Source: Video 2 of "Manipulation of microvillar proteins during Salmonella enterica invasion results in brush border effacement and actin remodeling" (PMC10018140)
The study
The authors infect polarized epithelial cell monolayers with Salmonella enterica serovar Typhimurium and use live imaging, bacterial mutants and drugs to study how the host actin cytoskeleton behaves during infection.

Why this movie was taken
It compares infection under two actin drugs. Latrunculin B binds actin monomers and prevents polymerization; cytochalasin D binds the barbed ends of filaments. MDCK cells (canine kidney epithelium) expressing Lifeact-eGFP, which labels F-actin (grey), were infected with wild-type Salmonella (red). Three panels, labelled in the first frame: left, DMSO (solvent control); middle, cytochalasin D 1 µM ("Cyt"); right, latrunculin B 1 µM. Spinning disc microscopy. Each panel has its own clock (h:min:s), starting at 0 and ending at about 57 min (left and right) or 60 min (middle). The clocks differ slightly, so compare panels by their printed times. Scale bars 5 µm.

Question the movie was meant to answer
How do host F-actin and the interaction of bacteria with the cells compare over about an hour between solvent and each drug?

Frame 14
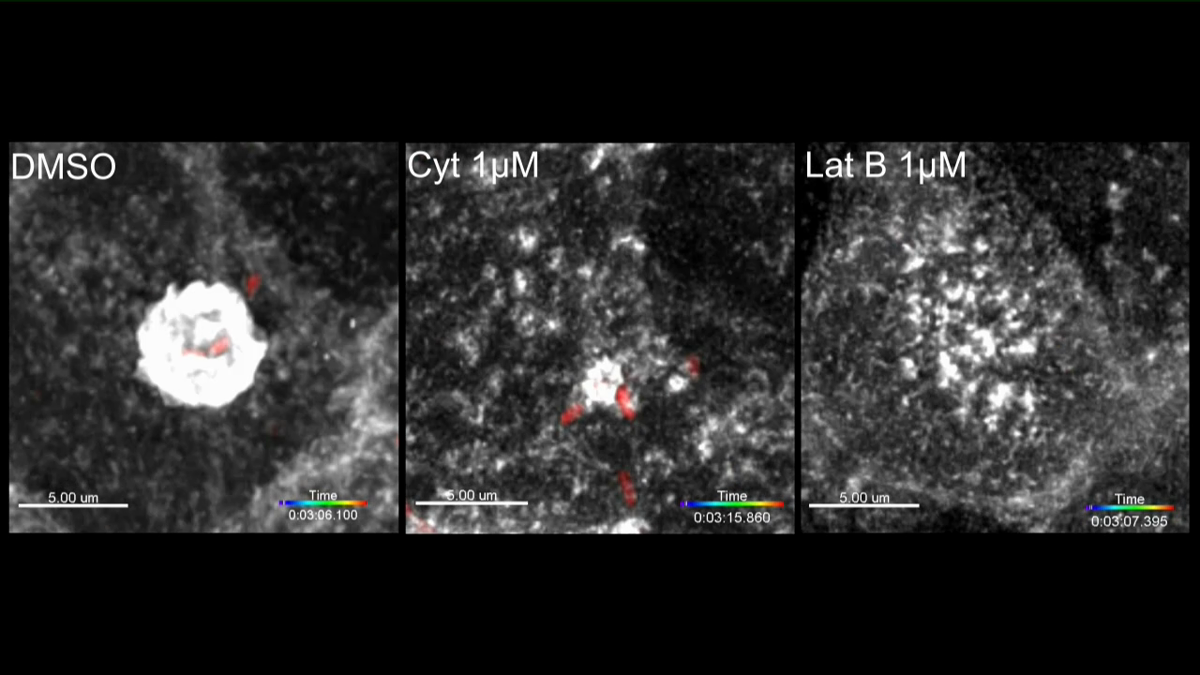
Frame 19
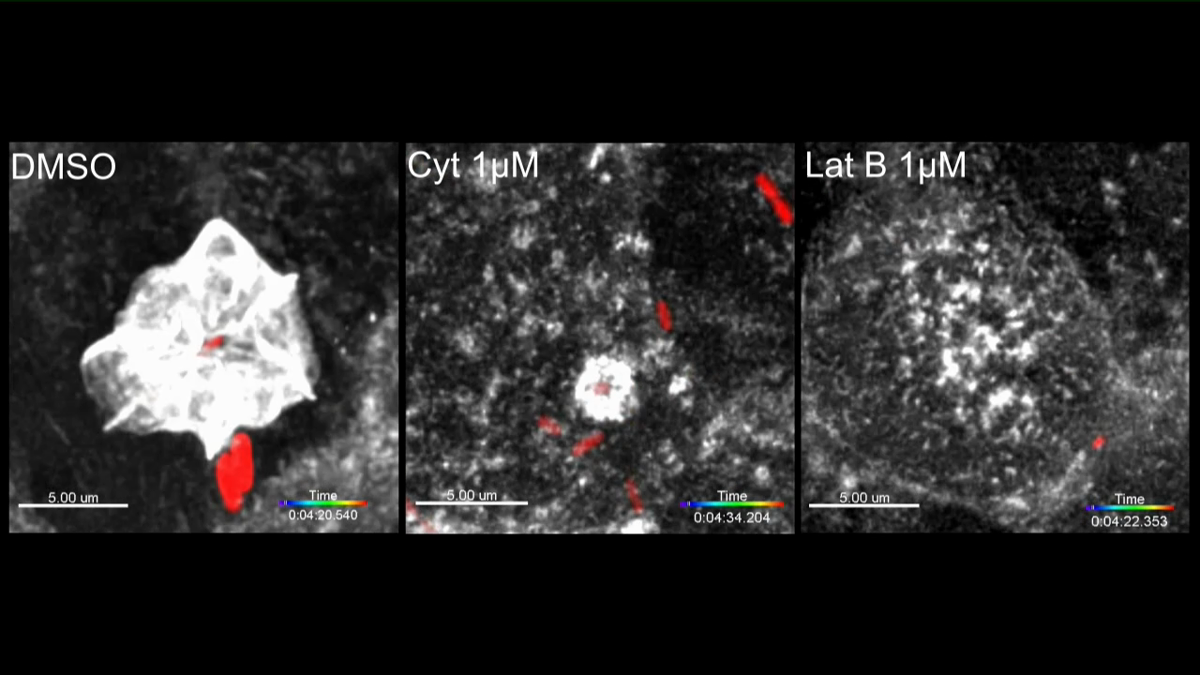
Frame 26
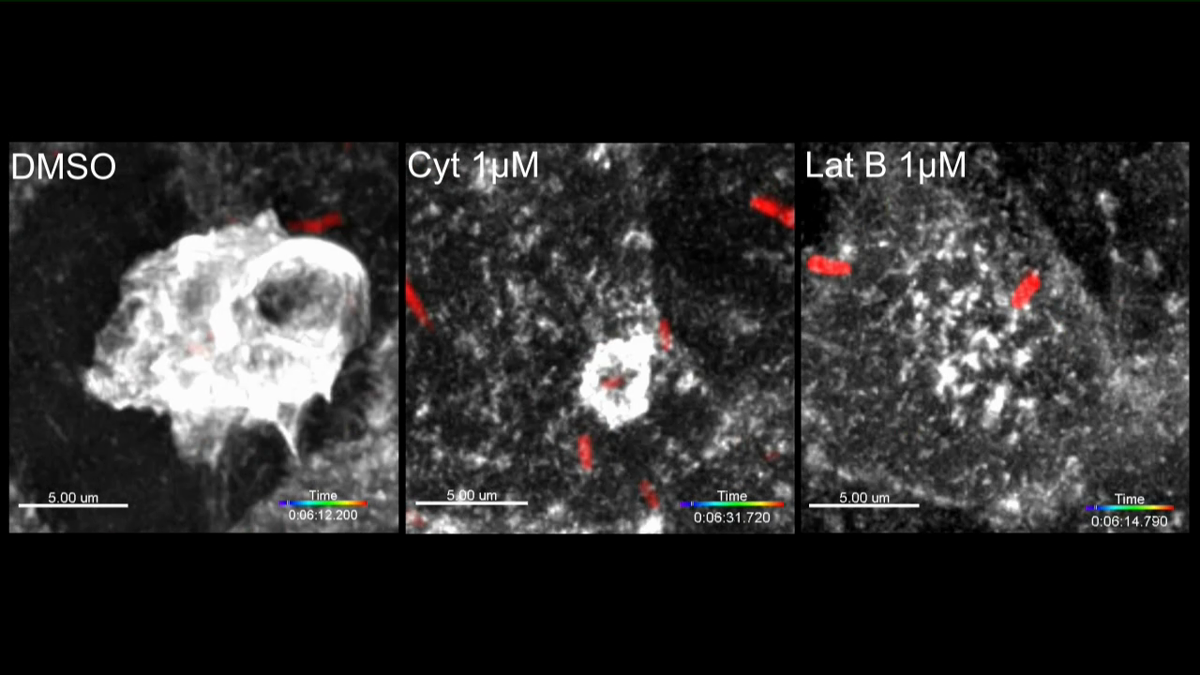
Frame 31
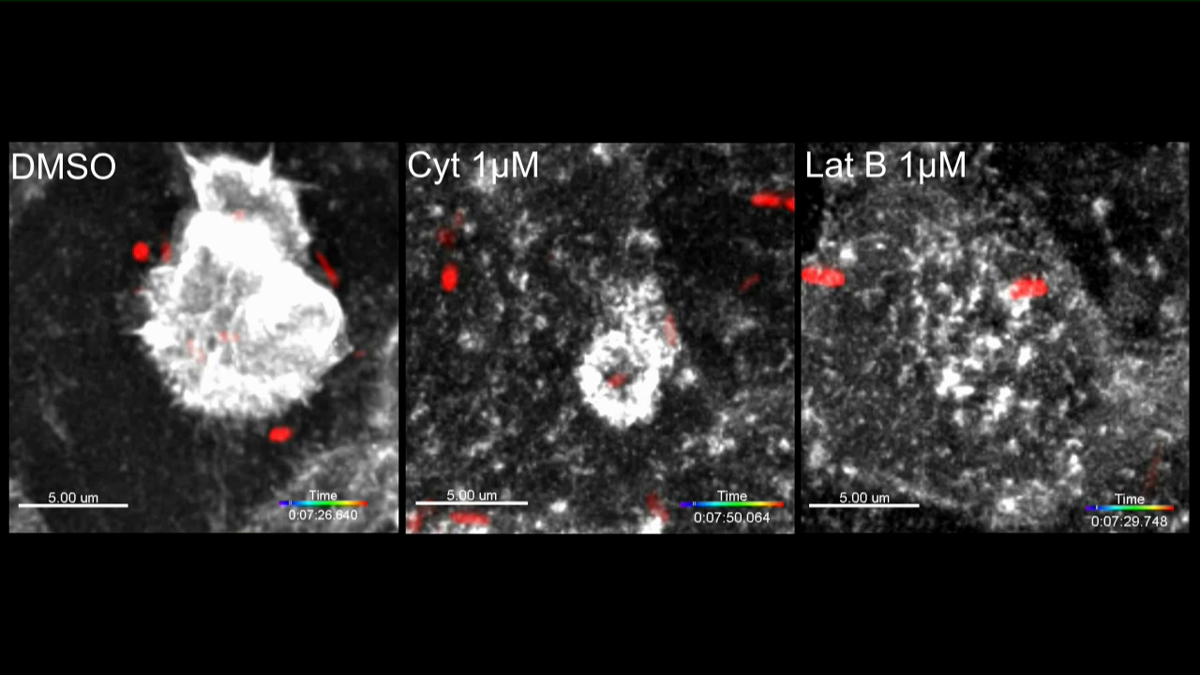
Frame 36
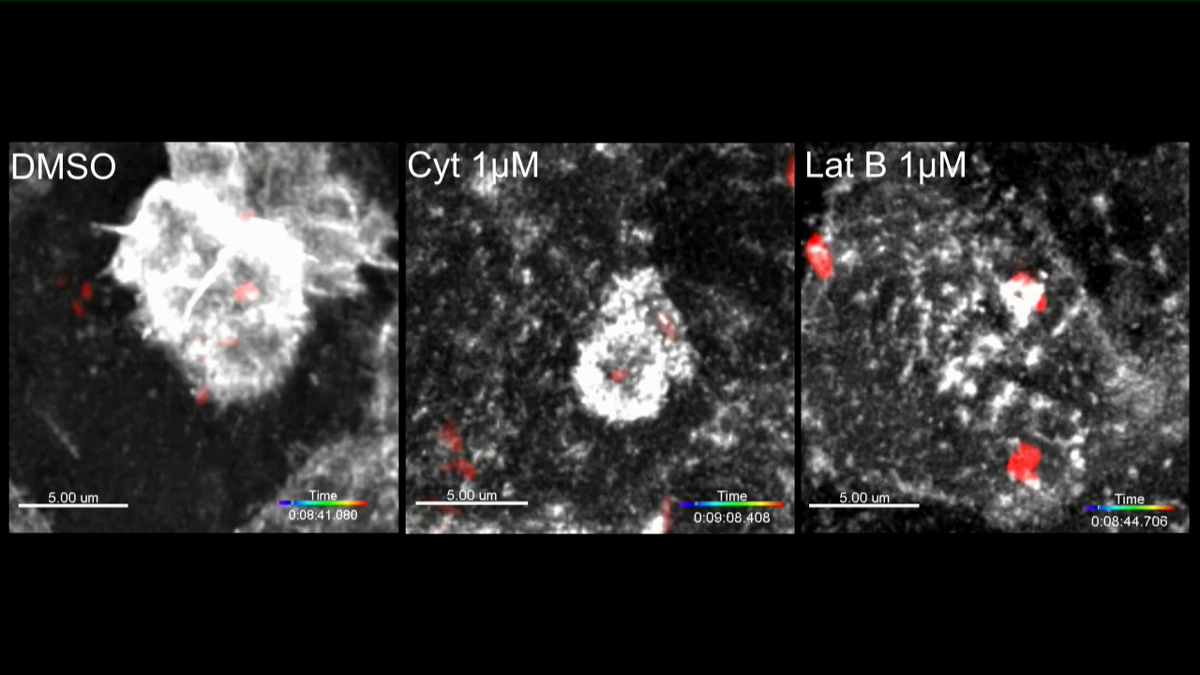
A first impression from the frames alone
One ruffle is paired with loss and partial return of F-actin across the whole cell apex. Frames: the invaded cell's fine apical Lifeact mesh starts to fade at 3:06 and falls by about half at 4:20, many µm from the ruffle, while the neighbours stay unchanged. The surface stays bare while the ruffle is large. Signal begins to return as the ruffle collapses (14:53), first as short filaments around the site and more weakly farther away. By 17:59 it is still below the starting level and has a filamentous or ring-like texture instead of dense puncta. Inference: either the ruffle draws on a limited actin or Arp2/3 pool shared across the apex, or effectors diffuse and dismantle microvilli. Microvillar loss during wild-type invasion is known; the matched timing of ruffle size and remote F-actin is the quantitative point.

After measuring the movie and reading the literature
Invasion ruffle strips actin from whole cell top
When one Salmonella makes a kidney cell throw up a large actin-rich ruffle, the fine actin signal over the rest of that cell's top surface fades within about two minutes and partly comes back as the ruffle collapses; the authors themselves report and plot the loss.

What cannot be tested here comes first: without total actin, unsaturated stacks or a bacterium-free ruffle, these films show a coupling, not its cause.

In the solvent panel a bacterium lands on the apex of a Lifeact-eGFP MDCK cell and raises a ruffle reaching about 55 µm² by 5.6 min. Over the same minutes the fine apical actin fades across the rest of the visible cell top. Far-left signal goes from 60 to 31 at 4:20 and 26 at 5.6 min, and texture from 8 to about 3. Both neighbours keep their levels during this fall, though one is later hidden and the other dims late. The first reader's observation is right.

Half-loss and half-growth fall within one frame of each other, and the correlation is strongest (-0.96) with the remote signal 37 s later. Loss is simultaneous from 3 to 8.5 µm, but return is graded: near baseline beside the site by 18 min, about 70% beyond 6 µm. The ring-like texture was not supported.

Movie 1 repeats the loss, giving 3 of 3 measured cells with large ruffles. In its wild-type cell the signal partly regrows and falls again at a second ruffle. Several measurements go the other way: left-side signal holds while a third ruffle is present, one region never recovers, and return in the solvent cell lags ruffle area. The single ΔsopE cell shows no clear loss at small ruffle sizes, with slow drift.

Competition for a shared actin supply remains the leading reading (about 45%), barely ahead of direct dismantling by effectors (about 40%), since effector dose and ruffle size vary together. Some of the depth may be Lifeact moving into the ruffle: ridge and junction signal also dimmed in Movie 1, and basal fibres look dimmer in Fig S3B despite the text.

The paper already makes the main claim. It plots ruffle against distant microvillar signal in one cell (Fig 4C), gives mean decay for 14 events per strain (Fig 4D), and names G-actin consumption and villin. It reports reticular actin just before retraction ends, and the 2024 follow-up describes filaments increasing around the site. Not found in the passages read are the repeat loss and the distance-graded return, each from one cell. The finding is real but already reported.

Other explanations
1. Effectors or signalling (SopE, villin/PLCγ, Ca2+, loss of ezrin) dismantle microvilli directly. For: the paper's model includes villin and PLCγ; the 2024 follow-up reports ezrin leaving the apex; the hysteresis and unrecovered regions fit a lasting effect. Against: in the DMSO cell return begins as the ruffle collapses and is strongest beside the site. A diffusing molecule could cross 8 µm within one frame (inference), so simultaneity does not exclude it. About 40% as main cause.
2. Lifeact probe drawn into the ruffle. For: in Movie 1 the ridge signal also fell, about 7.6 to 5.8, though that filter also responds to microvilli, and a junction region fell 65 to 38, so the fall is not confined to microvilli; basal fibres in Fig S3B look dimmer at 8-16 min although the text calls them unaltered. Against: microvillar loss is also reported in fixed phalloidin-stained cells (text). It may exaggerate the depth; about 12% as main cause.
3. Focus change or displaced apex: images are described as maximum projections chosen to avoid Z-drift, and neighbours hold. About 3%.
4. Bleaching or scaling: excluded for the DMSO loss by neighbours and reversal; not excluded for the small ΔsopE and cytochalasin drifts.

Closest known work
Nearest: PMC10018140 (source, opened): same remote loss, timing and proposed mechanism. Left over: the distance-graded partial return (1 cell) and re-loss at a second ruffle (1 cell), not found in the passages read.
PMC11183102 (same group 2024, opened in passages): after engulfment and retraction thin filaments appear round the invasion site and gradually increase; further invasions add reticular actin; ezrin leaves the apex. It already covers the outward return qualitatively.
PMC6586355 (opened in passages): actin networks compete for a limited monomer pool on beads; same principle, no microvilli or infection.
PMC7224572 (opened in passages): in mouse gut, entry is discreet without large ruffles and the brush border normalizes swiftly; limits relevance in vivo.
PMC7148320, PMC10164908 (search hits only, checks, not opened): growth-depletion feedback in vitro; self-limiting invasion.

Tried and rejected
Display rescaling or bleaching for the DMSO loss (neighbours hold, signal returns); repeated frames (removed before timing); travelling depletion front (none at 37 s resolution, 1 cell); mesh size change after recovery (autocorrelation width unchanged); one area-to-depth rule for growth and collapse (hysteresis; third ruffle in Movie 1). Exponential rate depends on start frame (0.39 ± 0.22 or 0.82 ± 0.19 per min), so not compared with the paper's 0.291. Ruffle actin mass not measurable (saturation). Latrunculin panel: actin already clumped, no clean ruffle, uninformative. First script failed on an import. Figure files were not available for numerical matching.

